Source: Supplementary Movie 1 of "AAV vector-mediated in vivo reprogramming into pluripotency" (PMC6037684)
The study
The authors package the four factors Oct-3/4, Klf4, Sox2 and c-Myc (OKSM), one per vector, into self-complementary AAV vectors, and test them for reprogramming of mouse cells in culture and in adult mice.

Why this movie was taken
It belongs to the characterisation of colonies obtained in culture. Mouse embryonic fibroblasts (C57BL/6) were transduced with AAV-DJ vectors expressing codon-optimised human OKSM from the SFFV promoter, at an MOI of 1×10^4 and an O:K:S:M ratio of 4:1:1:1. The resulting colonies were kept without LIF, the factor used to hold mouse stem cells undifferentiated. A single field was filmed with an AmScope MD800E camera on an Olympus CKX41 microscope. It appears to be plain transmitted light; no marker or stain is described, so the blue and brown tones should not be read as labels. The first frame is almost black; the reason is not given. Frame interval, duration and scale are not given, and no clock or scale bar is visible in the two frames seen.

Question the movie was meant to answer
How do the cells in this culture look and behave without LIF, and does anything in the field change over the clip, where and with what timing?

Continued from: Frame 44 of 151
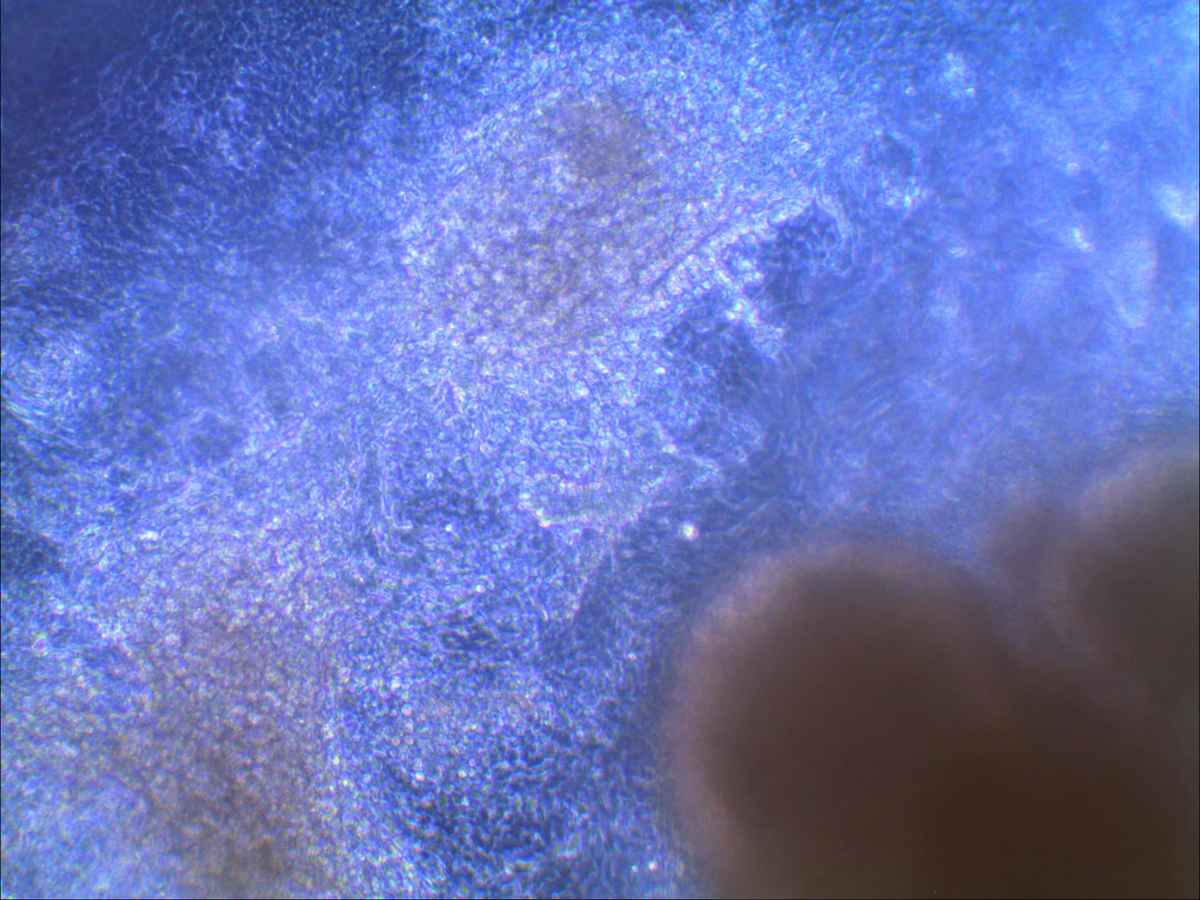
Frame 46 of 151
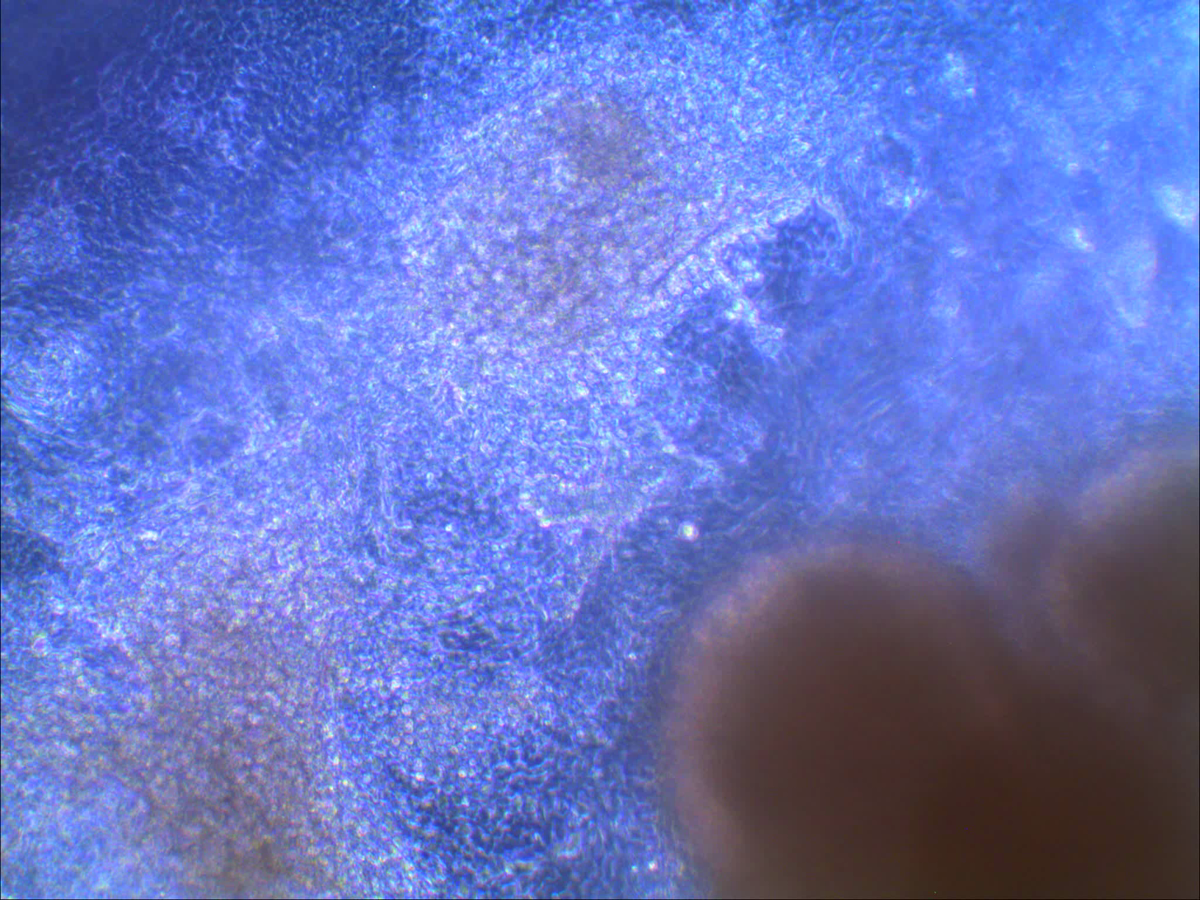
The culture rests after the beat at frames 40 to 41. Cells of both mounds keep their places and neighbours and the small bright body does not move, so recoil is complete and the contractile cells, probably cardiomyocyte-like, are between firings.

The aggregate shows no movement of its own. The far lobe's facing flank looks rounder and the cleft passes slightly more light, but the whole field brightens by about one per cent in the same step, and the rims of both lobes appear to shift together by a minute amount, as a lighting change at a thick, blurred border would make them do. A contraction in the far lobe should have moved that lobe and not the near one. There is therefore no sign here of a second tissue beating at its own pace, although weak shortening deep in the mass cannot be seen.

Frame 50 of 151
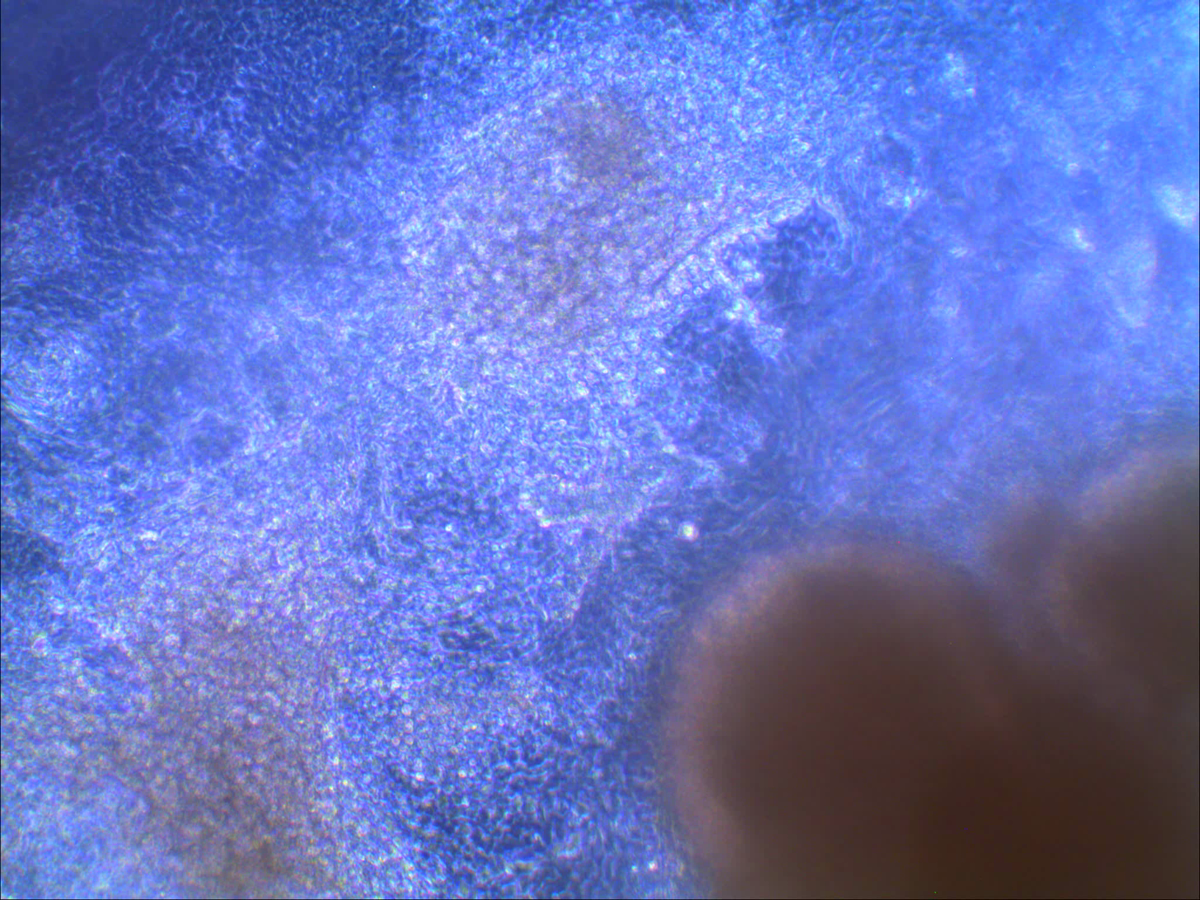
The culture is at rest over this interval. Individual cells in both mounds stay sharp and keep their neighbours, and the bridge and its folds do not bend or streak as they did in the beat at frames 40 to 41. The sheet has therefore relaxed to a stable resting position, which is what a brief, elastic contraction predicts and slow, ongoing tissue spreading does not. If cardiomyocyte-like cells drive it, they are probably between spontaneous firings.

The aggregate holds the same outline and cleft from 46 to 50, with no return stroke. The sheet relaxes within about two frames, so a sustained appearance like this cannot be a comparable beat and fits the unchanged, slightly brighter lighting. Only the sheet's beating is supported so far.

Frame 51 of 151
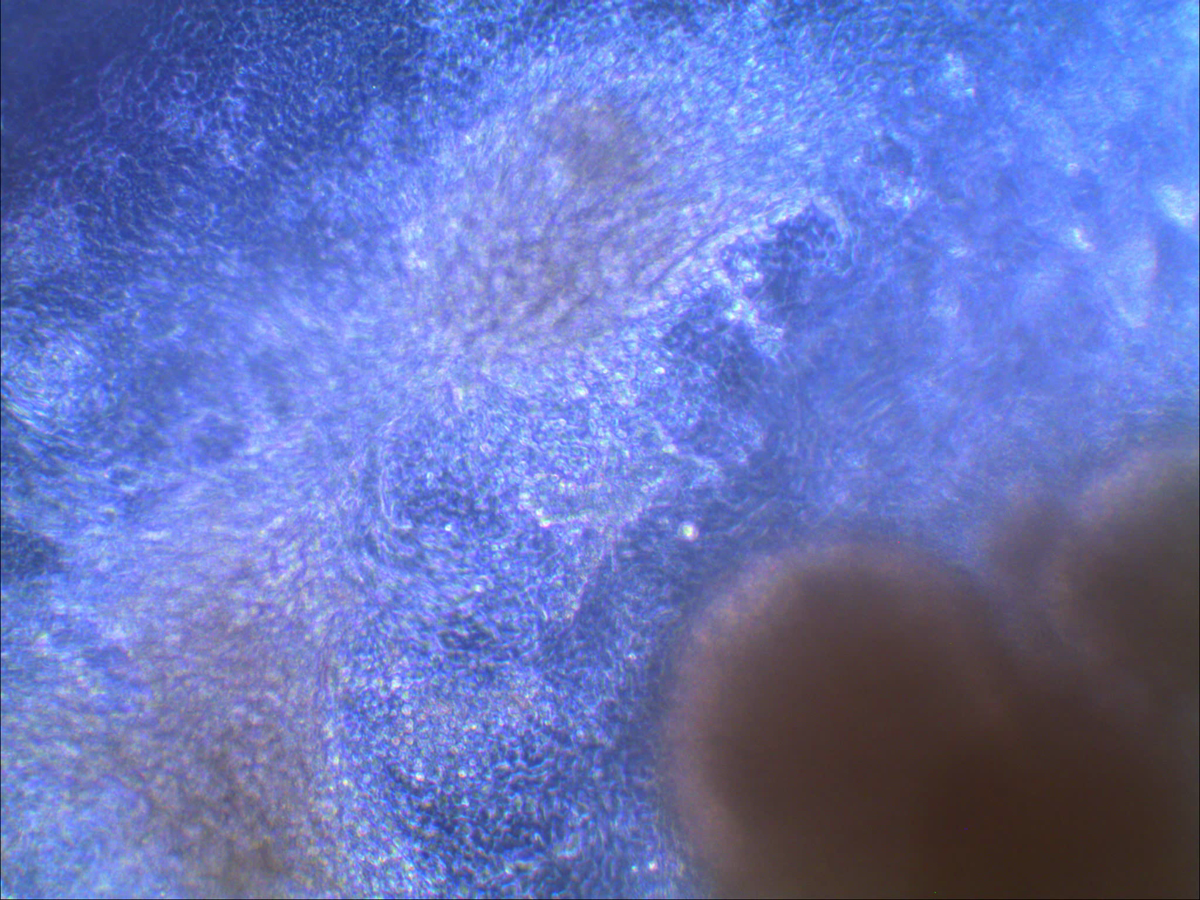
The sheet contracts again, and from rest within a single frame interval. Cells in the mound beside the ragged edge and along the bridge, crisp and separate a moment ago, smear into oblique streaks, and the tissue at the bridge bows into curved folds around the thin patch beside it. The farther mound has begun to blur only in the part next to the bridge. Cells nearer the ragged edge stay mostly sharp, so this is local shortening with a passive surround. One excitation spreading through coupled, probably cardiomyocyte-like cells would produce this, but a camera that reads its image line by line would also make the lower-lying mound appear to start later, so the order of the two mounds cannot yet be taken as conduction.

This beat follows the last by about 11 frames. With roughly 12 and 21 before it, the sheet looks like a fairly regular spontaneous beater that skipped one beat, which suggests pacemaker-like firing.

The aggregate keeps its outline; its slight change in shading comes as the whole field dims.

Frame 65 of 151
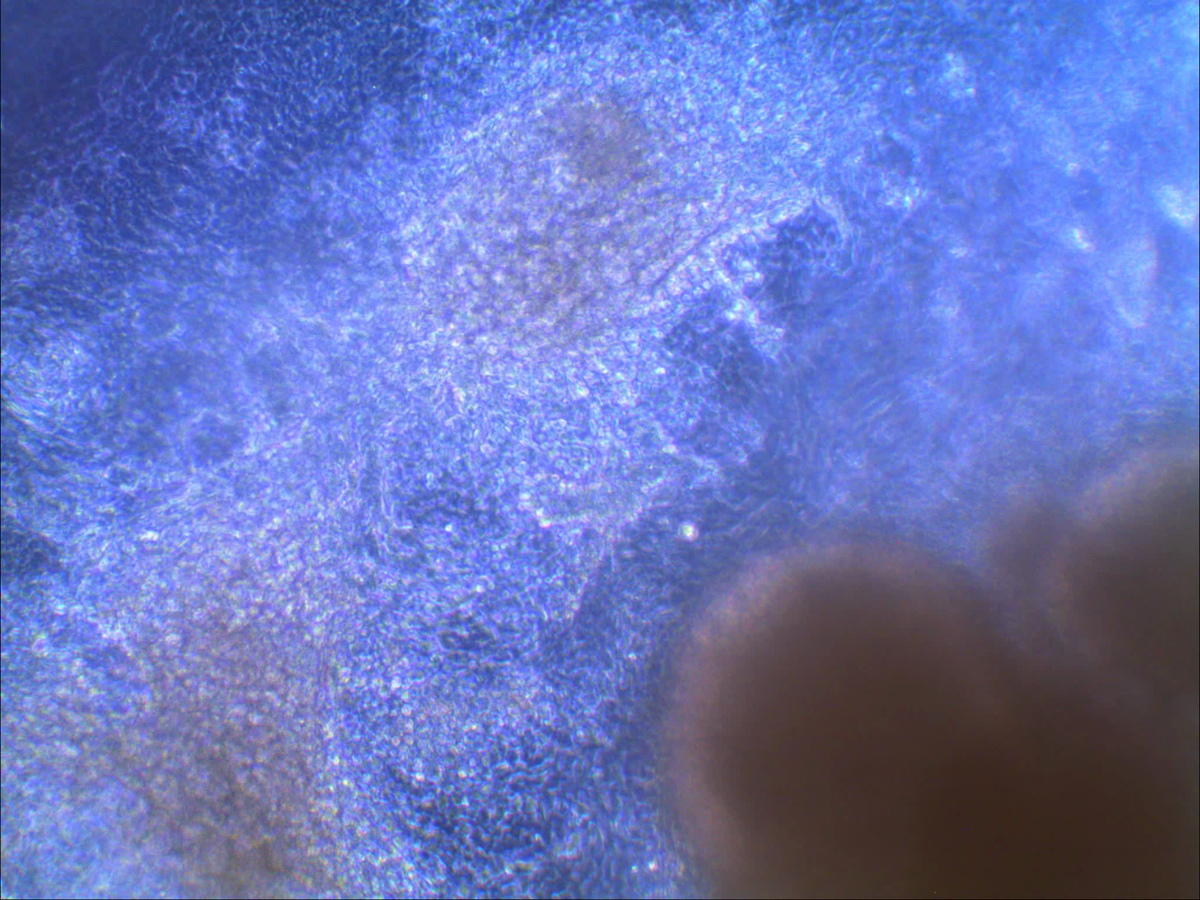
The sheet completes the beat begun at frame 51, rests, then beats and relaxes once more. At 52 the farther mound reaches its largest displacement toward the bridge; by 53 to 54 the cells are sharp again, and they hold their places through 61. At 62 the mound beside the ragged edge and the bridge smear, at 63 the farther mound is at its most displaced and the folds bow, and by 64 to 65 the cells are back beside the same neighbours. Shortening and recovery therefore take only two to three frames, followed by a longer rest.

This beat comes about 11 frames after the last, matching the earlier spacing and strengthening the case for a fairly steady rhythm with one beat skipped. Such repetition suggests pacemaker-like cells that depolarise spontaneously, probably cardiomyocytes; in those cells, calcium release drives shortening, and calcium reuptake and extrusion let the tissue recoil. No marker confirms this identity.

The aggregate keeps its outline and cleft through this beat, so it gains no support as a second beating site.

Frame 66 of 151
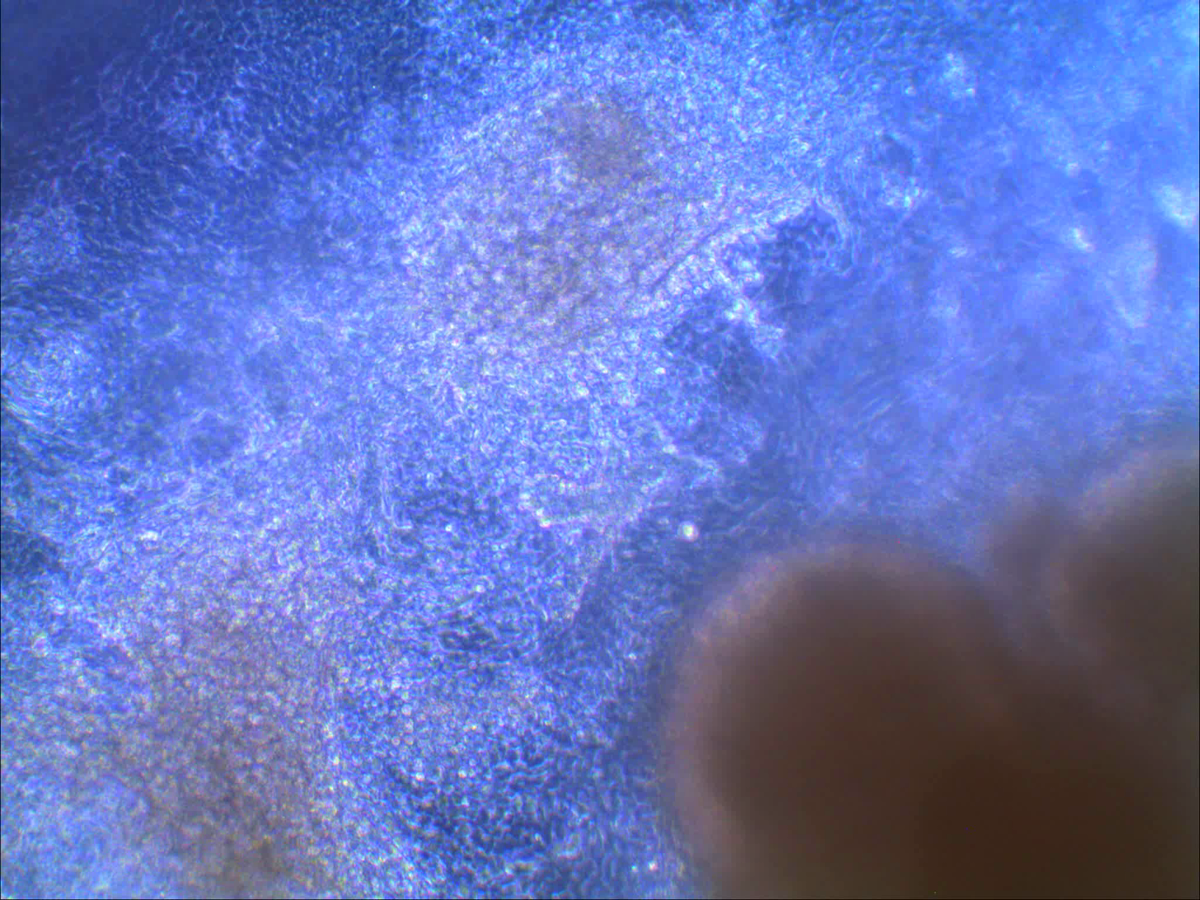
The beating sheet is back at rest. Cells in both mounds keep their positions and neighbours, and the folds beside the bridge stay as they were once the beat at frames 62 to 63 had relaxed. Recoil was therefore essentially complete by frame 65, and any contractile cells, probably cardiomyocyte-like, are in the quiet phase before their next firing.

The aggregate again looks slightly altered in a single step, with a clearer cleft and a better-defined flank on the far lobe. The whole field brightens slightly at the same moment, and the file redraws faint detail every five frames, of which this is one. The same look has come at such frames whatever the sheet was doing, and at 46 it persisted with the brighter light instead of recoiling. This fits lighting and compression, not muscle shortening. Weak contraction inside so opaque a mass is still possible, but these steps do not show it.

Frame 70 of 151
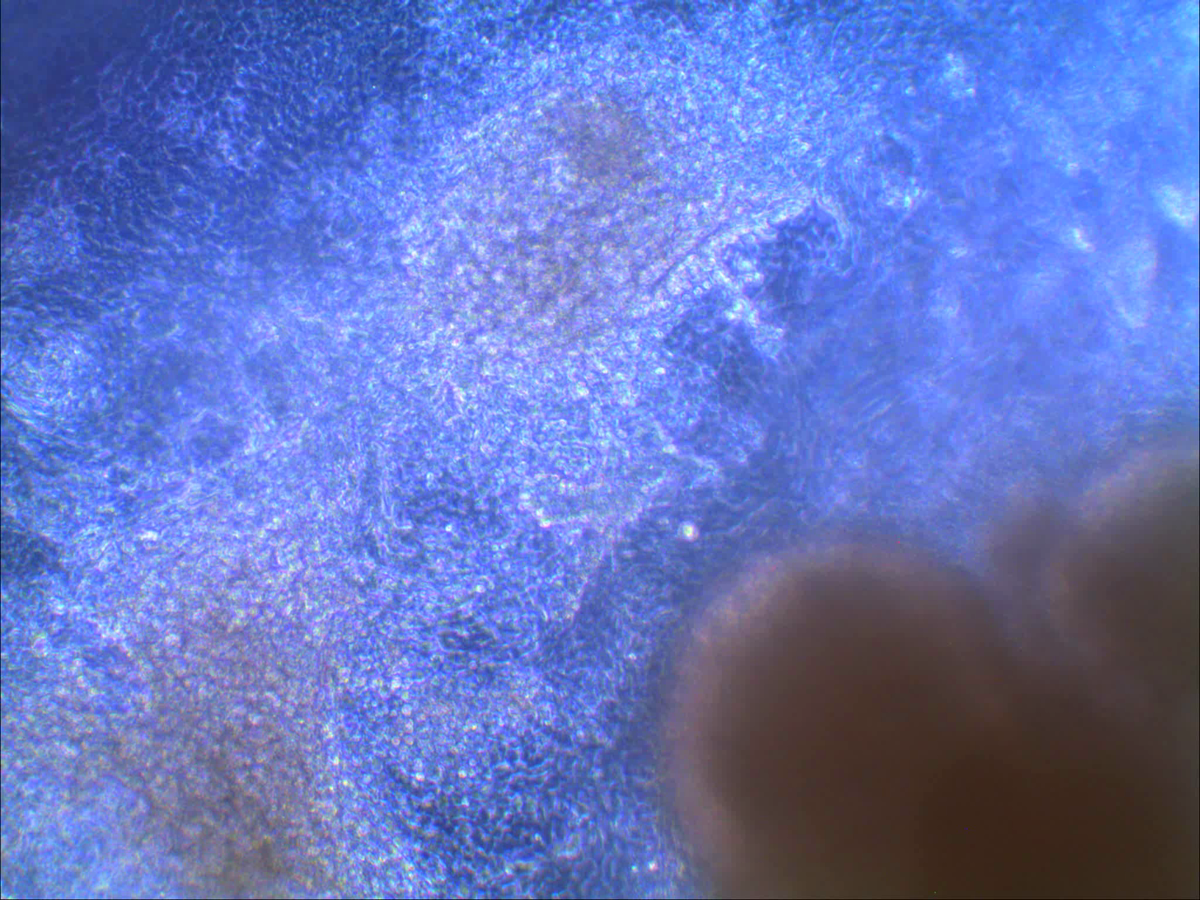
The sheet stays at rest throughout this interval. Cells in the mound farther along the sheet can be followed one by one with the same neighbours, the folds at its flank keep their curve, and nothing streaks as it did during the beat at frames 62 to 63. The tissue has now held its resting length for at least five frames since recoil, so the pause outlasts the beat itself. That fits cells, probably cardiomyocyte-like, that have cleared their calcium and are drifting back toward threshold, while the stretched matrix and neighbours keep the tissue at its set length. If the 10-to-12-frame rhythm holds, the next beat should come at about frames 72 to 74.

The aggregate keeps the cleft and lobe outline it had at frame 66, with no return stroke. A contraction as quick as the sheet's should have relaxed by now, so there is still no sign of a second beating site.

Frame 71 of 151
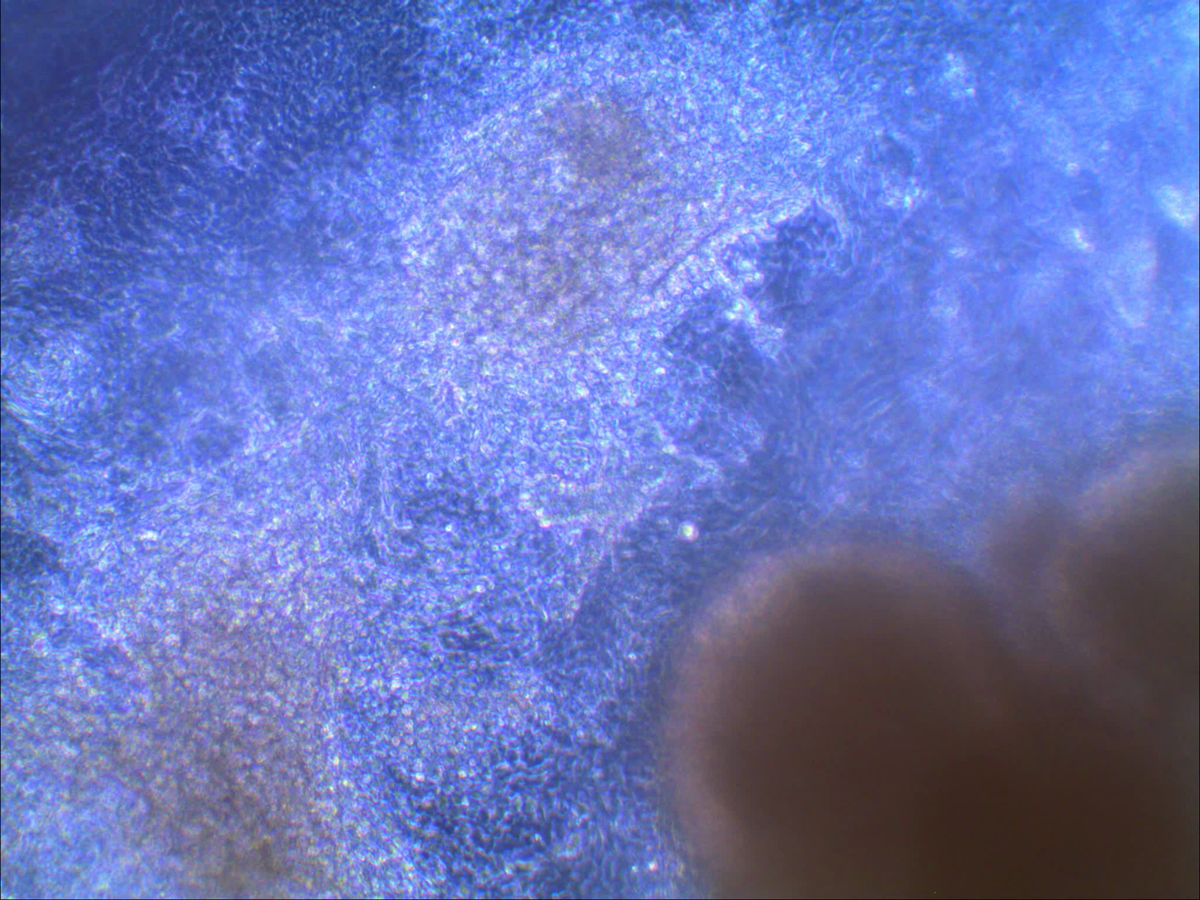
The sheet is still resting. Cells in both mounds keep their places and neighbours, and the folds at the mound's flank hold their curve, so about eight to nine frames after the beat at frames 62 to 63 no new shortening has begun. That is still within the 10-to-12-frame spacing, so the pause fits cells, probably cardiomyocyte-like, that have not yet reached threshold to fire again.

The aggregate does not visibly contract. Its lobes, the small bulge and the cleft keep their positions, and only the faint shading inside the lobes and along the far lobe's rim changes, as the field dims back to its usual level. With the sheet at rest, nothing is pulling on the aggregate, so this again fits lighting and redrawn detail, although weak contraction deep in so opaque a mass could still go unseen.

